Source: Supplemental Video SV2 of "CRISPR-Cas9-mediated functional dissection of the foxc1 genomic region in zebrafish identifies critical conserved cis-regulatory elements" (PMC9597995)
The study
The authors use CRISPR-Cas9 to delete candidate noncoding regulatory regions around zebrafish foxc1a and foxc1b, the two orthologs of human FOXC1 (a transcription factor gene linked to eye disorders), and examine the resulting lines for gene expression and development.

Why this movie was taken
It is part of the basic examination of the line foxc1a ΔCED2-3, which carries a deletion of about 82.7 kb downstream of foxc1a that includes two conserved elements, CED2 and CED3. Living embryos are filmed at 78 hours post-fertilization. Two panels are stacked: wild type (label WT) above, homozygous mutant (label CED2-3) below. Images are greyscale, apparently transmitted light; no fluorescent marker is mentioned. The first frame shows the caudal region and the last the head and trunk, so the view changes during the file. A red arrow is overlaid on the lower panel in the first frame. Frame interval, playback speed and scale are not given.

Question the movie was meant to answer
How does blood flow in homozygous ΔCED2-3 embryos compare with wild type in the regions filmed?

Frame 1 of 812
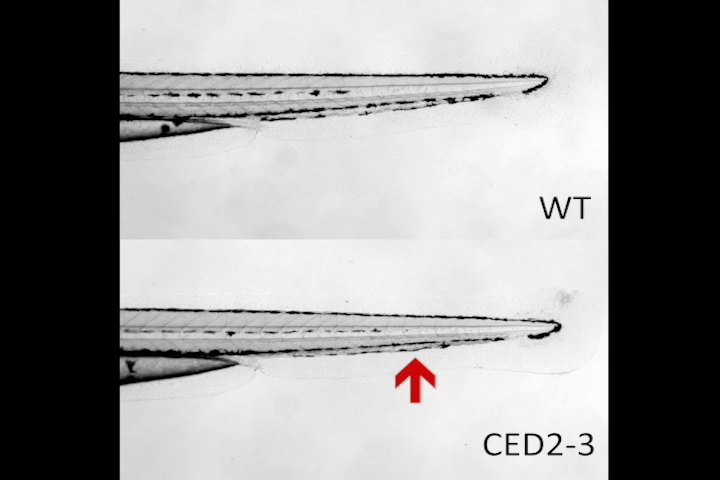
These are the tails of two 78 hpf zebrafish, where blood makes a closed loop. The heart, out of view, drives erythrocytes down the dorsal aorta beneath the notochord and into the caudal artery. Near the tail tip they turn into the caudal vein and its plexus and return headward, while intersegmental vessels carry side branches between the somites. No vessel is labelled, so flow must be read from the movement of erythrocytes through transparent tissue.

Foxc1a is a transcription factor that, in other zebrafish work, supports somite and vascular development. Deleting CED2 and CED3 could remove enhancers that set where or how strongly it is expressed; the movie tests whether circulation suffers.

At this moment, the mutant's body plan looks largely intact: its tail is straight, with a continuous notochord, regular chevron-shaped somite boundaries, a tapering yolk extension and melanophore stripes like those of the wild type. Any circulatory defect would therefore not come with gross loss of trunk segmentation. The arrow marks the mutant's ventral tail, where the caudal vessels run. The ventral melanophore rows that frame the vein lie almost as far apart there as in wild type, so the space for the venous plexus has not obviously collapsed. One still frame cannot show whether blood is moving.

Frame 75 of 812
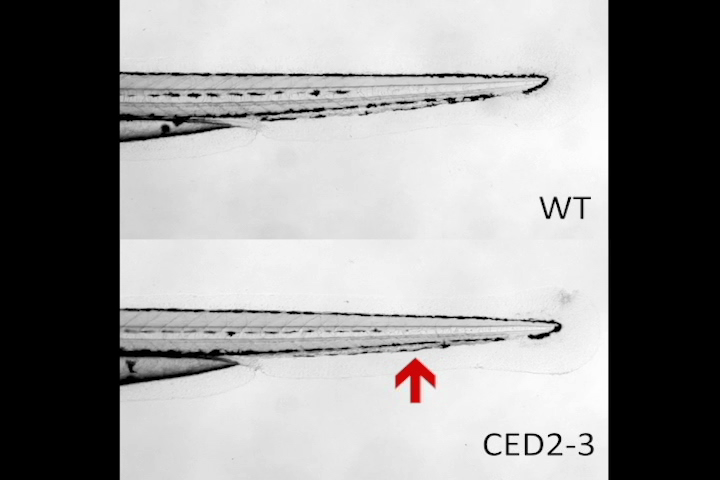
Blood is circulating through both tails. Erythrocytes pass tailward along the caudal artery and headward along the caudal vein in wild type and mutant alike, so the mutant's loop is open at the arrowed site. The cells are too small to single out in one frame, but the streaked grain they give the vessels changes far more from frame to frame than the muscle beside them, and in the vein it shifts steadily toward the head. The bodies hold still with no muscle twitch (they are probably anesthetized), so the movement belongs to the blood.

The mutant's venous blood is slower. Its pattern advances a little under half as far per frame as the wild type's in the caudal vein, and about 40% as far in the cardinal vein above the yolk extension. The two clips appear to repeat frames at the same cadence, so this probably reflects speed, provided both were recorded at one rate. Arterial cells move too fast between frames for an equally firm comparison.

The mutant tail shows no growing pool of blood or swelling, which argues against hemorrhage or a fluid leak. The early reading is reduced speed without a block.

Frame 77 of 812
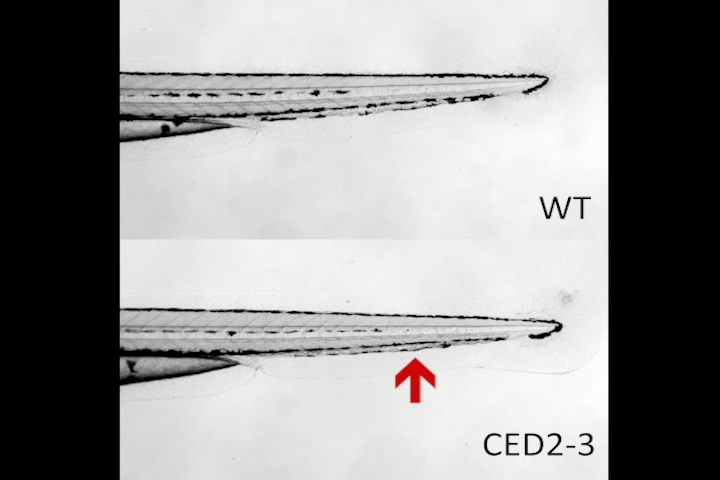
Blood keeps moving even across these two frames. In the wild type, whose tail stays in place, the erythrocyte pattern in the caudal vein slides a short way toward the head. This is what venous return should do, and it shows that flow is visible over very short intervals.

The mutant's trunk, yolk extension and fin fold shift very slightly together, with no change in somite spacing or bending of the notochord. This is a passive displacement of the whole body rather than a muscle contraction. It disturbs the vessel pattern enough that the mutant's venous flow cannot be judged from this pair of frames alone; the preceding frames, which show headward flow there, remain the better evidence.

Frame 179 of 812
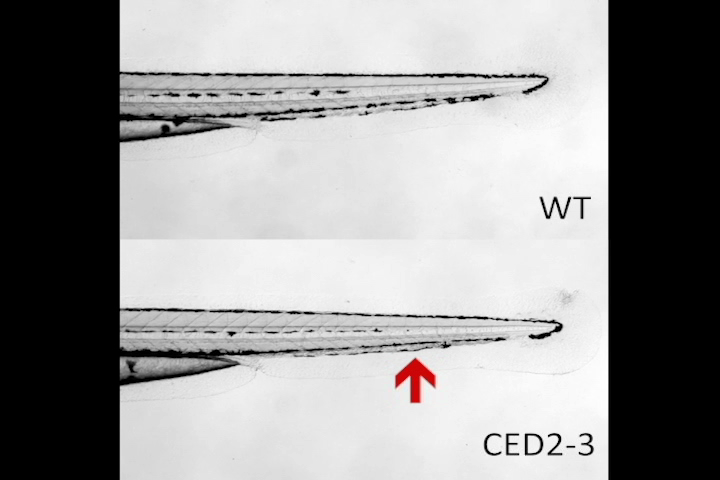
Circulation continues steadily in both tails. Arterial erythrocytes run tailward and venous erythrocytes run headward throughout, and the mutant's venous pattern still advances a little under half as far per frame as the wild type's. The mutant's small displacement does not continue, and neither embryo's somites contract, so the difference is in the blood and not in the body.

The mutant's vascular tree is also perfused in its finer parts. The thin intersegmental vessels between its somites flicker with passing erythrocytes up toward the dorsal side, and the artery-to-vein turn lies about as close to the tail tip as in wild type. Blood therefore does not return headward before it reaches the distal tail, which weakens the idea of a shunt bypassing that region.

The mutant's muscle and notochord stay transparent, with sharp somite boundaries and no opaque patches that would suggest dying tissue, as expected of a tail that is still supplied with blood.

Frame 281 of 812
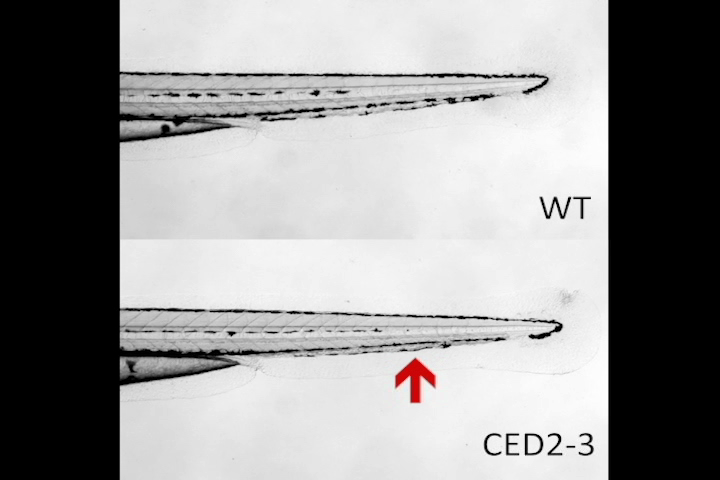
The mutant's slower venous return is a steady state. Erythrocytes keep flowing headward through its caudal vein at a little under half the wild type's advance per frame, with no stop, reversal or gradual recovery. The cardinal vein farther forward shows the same gap, about 40% of the wild type's advance, so the slowing is not confined to the arrowed site.

That pattern helps separate two explanations. If an early connection between artery and vein were diverting blood, the distal tail should be poorly supplied while the trunk end of the vein kept its speed. Instead both ends are slow and the distal tail is still reached. A weaker output from the heart, or a wider total venous path, fits better; views of the heart should help choose.

The mutant's ventral tail neither swells nor darkens, so slow return is not building into congestion during filming.

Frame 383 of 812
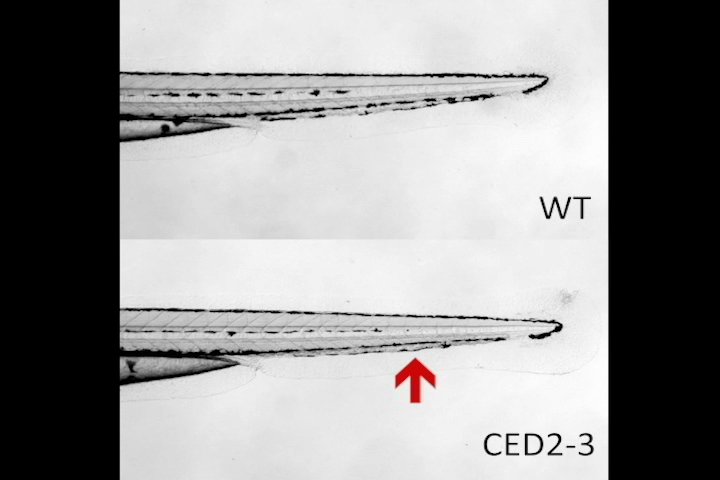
Flow remains steady and the venous gap persists: the mutant's caudal vein still carries erythrocytes headward at roughly 40% of the wild type's advance per frame, while its artery still supplies the tail. The contrast has now held over four successive stretches of the movie.

At the arrow, the moving venous stream is about as broad in the mutant as in wild type, and it lies about as far below the artery. The mutant's venous plexus is therefore neither collapsed nor clearly dilated in side view, although its depth cannot be seen. The erythrocyte pattern is stronger in the mutant vein, perhaps because slower cells blur less or are more crowded; focus could also contribute.

In other zebrafish of this age, the venous plexus and its stromal cells form the caudal hematopoietic tissue, where blood stem cells lodge and multiply (PMC9977867). Slow flow could alter that niche, but nothing here reports on stem cells.

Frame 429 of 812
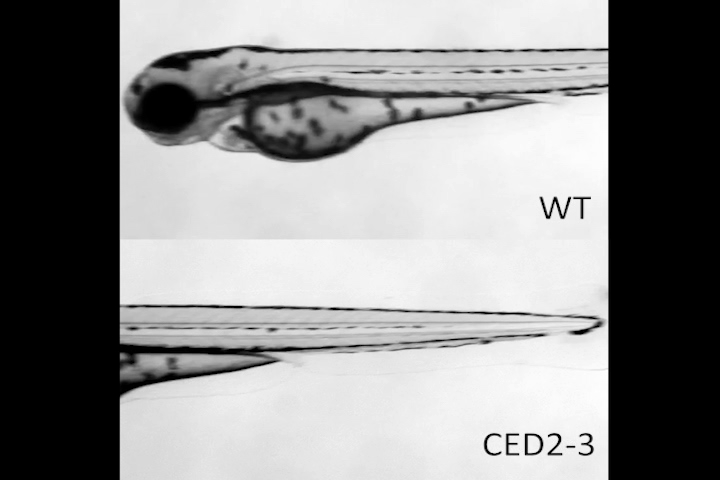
The wild type now shows the pumping end of the loop. Its heart sits in the pericardial cavity between the jaw and the front of the yolk. In zebrafish of this age, the ventricle sends blood through the pharyngeal arch arteries into the dorsal aorta, and blood from the tail returns through the cardinal veins to the atrium. Both fish change position only because the view is being moved headward, so this is not swimming, and the move hides any heartbeat. Until each view began to move, blood was still flowing headward in that fish's caudal vein; the mutant's view started later.

The wild type's pericardium is clear and only modestly bulging, with no obvious edema, and gives a baseline for the mutant. If the mutant heart pumped weakly enough to explain its slow venous return, fluid might collect there or blood might back up over the yolk. A normal-looking heart would instead leave smaller stroke volume or a difference in the vessels to be considered. The mutant's head and heart are not yet in view.

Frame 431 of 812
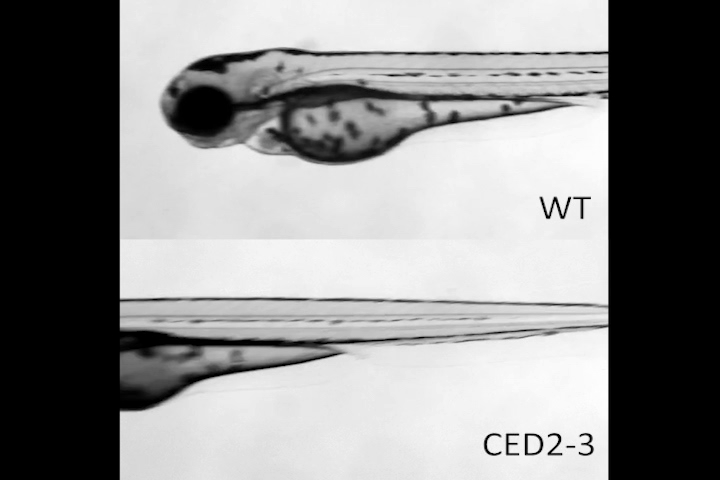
Neither embryo moves by itself over these two frames: each body shifts as a rigid whole, with no bending of the notochord, as the view continues headward. The wild-type heart keeps the same outline inside its clear pericardium, but two frames taken during this shift cannot show whether it is filling or contracting.

The new information is in the mutant, where the back of the yolk ball is coming into view. The yolk narrows normally into its extension, and the ventral fin fold lies close to the body, so there is no obvious fluid swelling around this part of the yolk. That argues weakly against severe, body-wide edema from heart failure, although the pericardium, where fluid would probably show best, is still hidden. The mutant's yolk looks darker than the wild type's. Melanophore cover, thicker or more opaque yolk, or uneven lighting and focus could explain this, so it should not be read as pooled blood.

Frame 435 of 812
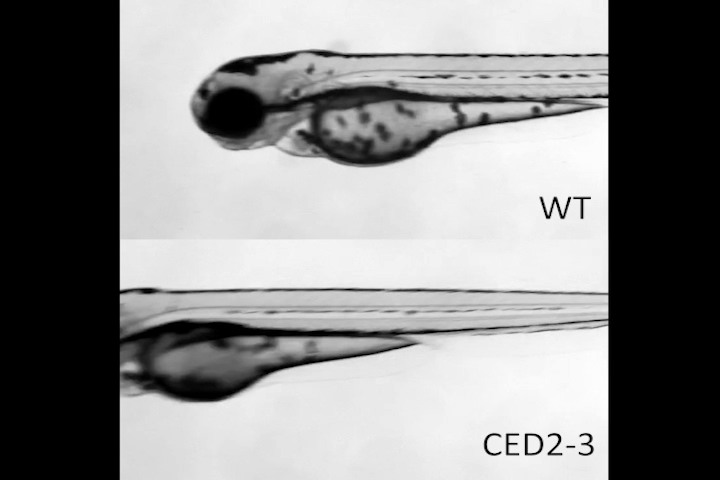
The mutant's whole yolk ball and the back of its pericardial cavity are now in view, as both fish are carried past rigidly. Its yolk has kept a rounded front and is about as long and deep as the wild type's, so yolk use has probably been similar so far. The visible part of the pericardium is clear and does not bulge below the yolk or flatten its front, as a large effusion often does in embryos with heart failure. This weakens the idea of severe heart failure, but mild edema or weak pumping could still go unseen because the front of the cavity is hidden.

The mutant's yolk stays darker as it moves across the field, making uneven lighting alone less likely; melanophore cover, yolk opacity or focus remain possible. The rapid shift hides heartbeat and blood movement in both fish, so this stretch adds nothing to the slower venous return seen in the mutant's tail.

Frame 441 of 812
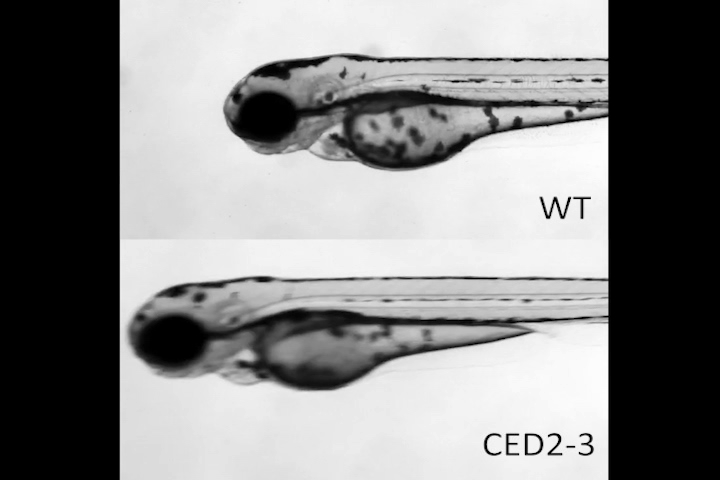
The mutant's pump is now in view, and the whole outline of its pericardium can be compared with the wild type's. The mutant heart lies in the expected place between jaw and yolk, inside a small, clear cavity that bulges no more than the wild type's. This fills the gap left when the front was hidden and makes a large pericardial effusion unlikely. In other work, most zebrafish lacking foxc1a altogether have pericardial edema by 72 hpf, and some bleed inside the head (PMC7912076); this embryo shows neither, so losing CED2 and CED3 is milder than losing the gene. A mildly weak or slow heart remains possible and would fit the slow venous return in the tail. Both bodies are still being carried rigidly through the view, so the heartbeat cannot yet be judged.

The mutant head also has a pigmented eye, an ear vesicle and a jaw region, with no obvious dark pool of blood in the transparent brain tissue. Foxc1 genes act in the cornea and drainage tissues at the front of the eye, but the dark retinal pigment and soft focus hide any such defect.

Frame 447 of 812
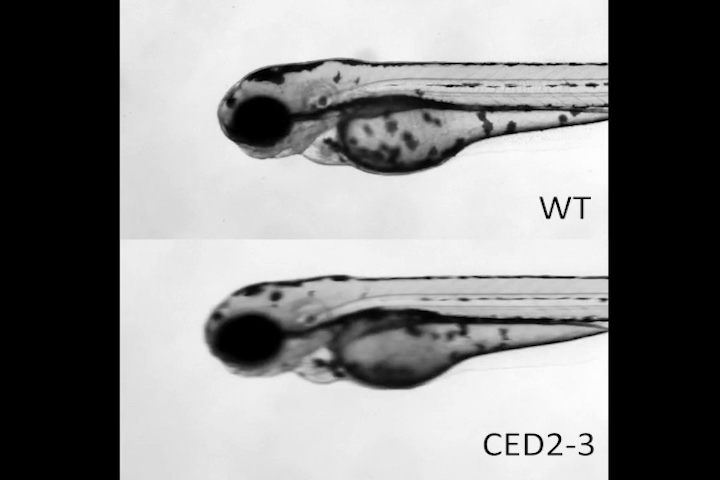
Neither embryo moves by itself over this interval. The mutant is carried rigidly tailward through the view in steps and the wild type shifts only slightly, so both hearts now lie in almost the same place relative to their heads and can be compared more directly. The mutant's pericardium keeps its small, rounded, clear outline, which supports the earlier reading that fluid has not built up around a badly failing heart.

Each fish has a dark patch inside or over the pericardial cavity, just in front of the yolk. In the mutant it travels with the surrounding tissue and keeps nearly the same shape, so it is probably a melanophore and should not be taken for trapped blood, though blood in the atrium cannot be excluded. No chamber can be seen filling or emptying in either heart, and soft focus in the mutant would hide a small beat. Heart rate, which bears on why the mutant's venous blood is slow, must wait until the view settles.

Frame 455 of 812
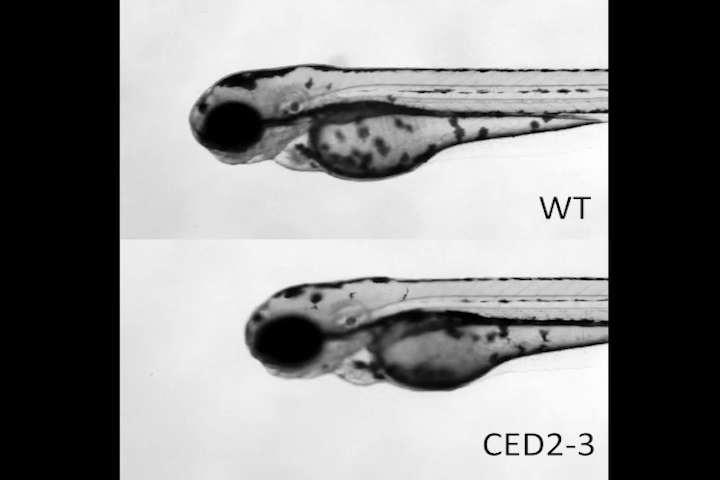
Neither embryo moves by itself over this interval. The two bodies are carried rigidly in opposite directions along their length, so this is repositioning rather than swimming, and it still hides heartbeat and erythrocyte movement.

What the mutant gains is sharper anatomy as it comes into better focus. Its ear has formed a rounded vesicle with a distinct otolith inside, the small melanophores over the hindbrain show fine branches, and somite boundaries are visible in the front trunk. These structures look comparable to the wild type's, so their earlier blur was optical and not a sign of degenerating tissue. The brain also stays clear, with no pool of blood.

The mutant's yolk remains darker even as the surrounding tissue sharpens, which makes poor focus a less likely explanation, although the yolk may lie in a different focal plane. Its pericardium remains small and clear, so its slow venous return still comes without the fluid build-up of a badly failing heart.

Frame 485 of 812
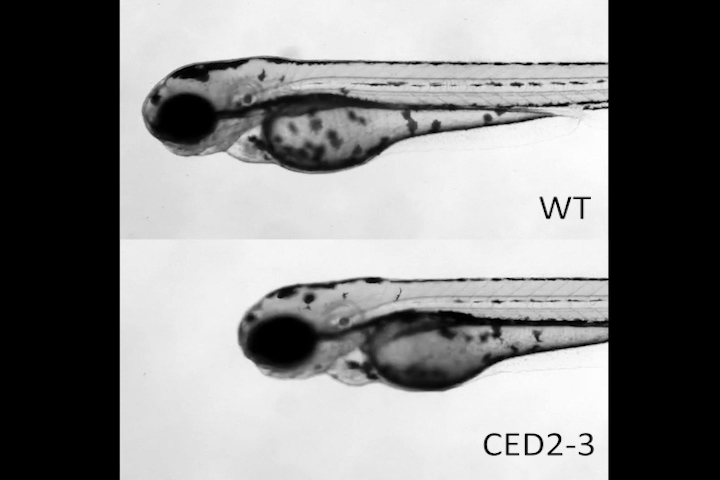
Both hearts are beating. Once each fish's own displacement is followed, a chamber just ahead of or below the dark pericardial patch darkens and clears in turn while the yolk beside it keeps its tone. A chamber filling with erythrocytes and then emptying would produce this, because hemoglobin absorbs transmitted light. The mutant's chamber darkens twice, about 14 frames apart. The wild type's changes less in tone and its darkenings fall about 12 frames apart, but two beats during a moving view are too few for a rate.

The dark patch itself persists through these changes in each fish, which supports a melanophore rather than blood. The mutant's pericardium stays small and clear, so its pump is active without any sign of fluid backing up.

The mutant's heart is therefore not silent, and its slow venous return must come from a lower output, a difference in the vessels, or both. The trunk vessels cannot be read while the bodies are still being carried along.

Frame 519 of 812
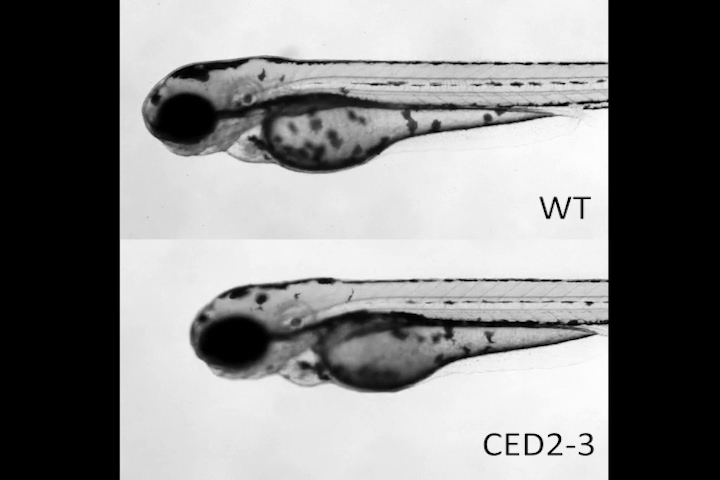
The mutant heart keeps a regular beat while the fish is carried headward through the view. With the body's movement followed, its chamber darkens every 12 to 14 frames, while the yolk beside it keeps its tone. The wild type stays in place, and its rounded grey chamber visibly fills and shrinks under the dark patch, with fine comb-like lines where the wall or blood moves faster than one frame can record.

The wild type's trunk now shows where that pumping goes. Erythrocytes run tailward in the dorsal aorta just beneath the notochord and return headward in the cardinal vein below it, covering about as much distance per frame in the vein as they did above the yolk extension in the tail view. This trunk flow gives the baseline for the mutant, whose own trunk vessels cannot be read until its body stops moving.

The mutant's yolk extension is now visible almost to the vent, tapering smoothly under a flat ventral fin fold. With the still small pericardium, this argues against body-wide edema.

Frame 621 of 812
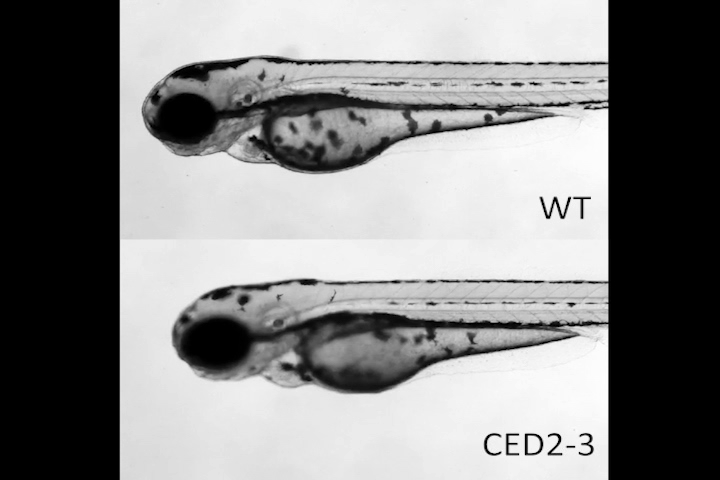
With the mutant's body at rest, blood can be seen circulating through its trunk as well. Erythrocytes run tailward in its dorsal aorta and headward in its cardinal vein, as in wild type, but the mutant's venous pattern advances only about a third to 40% as far per frame. The slowing found in the tail therefore extends along the trunk, which points to a body-wide reduction in flow speed rather than a defect confined to the arrowed tail.

Both hearts beat regularly. The mutant's cycle lasts about 13 to 14 frames and the wild type's about 11 to 12, so the mutant heart is roughly 15% slower if the two clips were recorded at one rate. Its chamber changes strongly in tone while the eye, ear, jaw and yolk hold still, and comb-like lines confined to the heart mark the same fast local movement.

A beat only about 15% slower is too small a change to account alone for venous blood moving at less than half speed. Each beat probably also ejects less blood, or the veins offer a larger total cross-section; neither volume can be measured here.

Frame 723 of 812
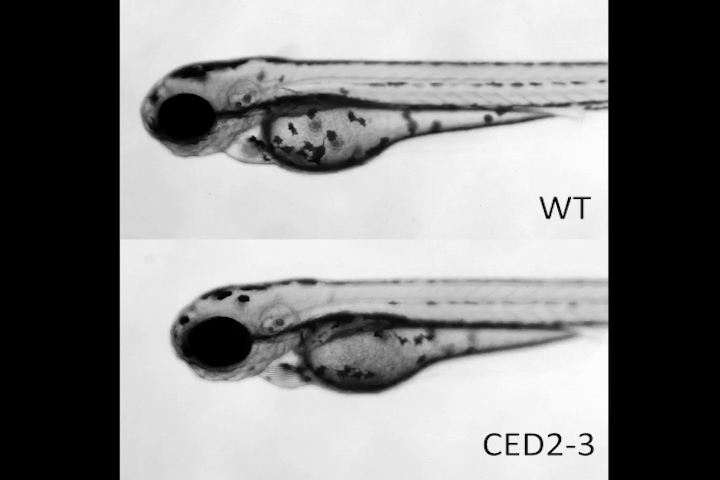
Both hearts keep beating while the rest of each body stays still. The mutant's cycle remains about 14 frames against about 11 in wild type, so its slower rhythm persists. The comb-like motion lines seen earlier in the mutant now appear briefly inside the wild-type pericardium, then return in the mutant's heart region at the end, each time with the nearby eye and yolk edge unbroken. The wild-type chamber shows as a rounded grey area of changing extent, probably blood-filled. The mutant's heart region looks paler in many phases, but it darkens clearly with each beat, so it is receiving erythrocytes.

Focus has moved to another depth, resolving both otoliths in the mutant's ear and branched melanophores on both yolks. The mutant's yolk looks granular and remains darker between its melanophores, so more opaque yolk now seems likelier than defocus or pigment alone.

The trunks have blurred, but the mutant's cardinal vein still carries its blood headward at the same slow pace. The change of focus spoils the wild type's venous trace here, so the comparison rests on the sharper stretches.

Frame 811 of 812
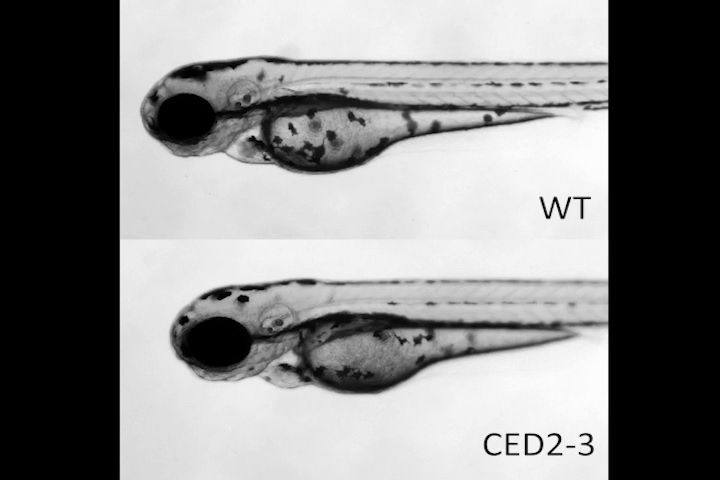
The mutant heart keeps beating to the end, still with a cycle of about 13 to 14 frames against 11 to 12 in wild type. Its chamber shows as a rounded area beneath the dark pericardial patch, darkening and clearing in regular turn while the eye, ear and yolk stay still. The darkening is at least as marked as before, so the paleness noted last time reflects the phase of the beat or focus rather than a heart lacking blood.

Venous return can again be compared in both trunks. Erythrocytes move headward in each cardinal vein, and the mutant's pattern still advances less than half as far per frame as the wild type's. The gap first seen in the tail has thus lasted through the movie and along the body.

The mutant's pericardium stays small and clear, so pump failure severe enough to cause edema is unlikely. In other work, embryos lacking foxc1a altogether lose blood flow from about 72 hpf (PMC7912076); this embryo, six hours past that age, keeps a complete but slower circulation. A modest fall in cardiac output fits best, though a larger venous bed could add to it.

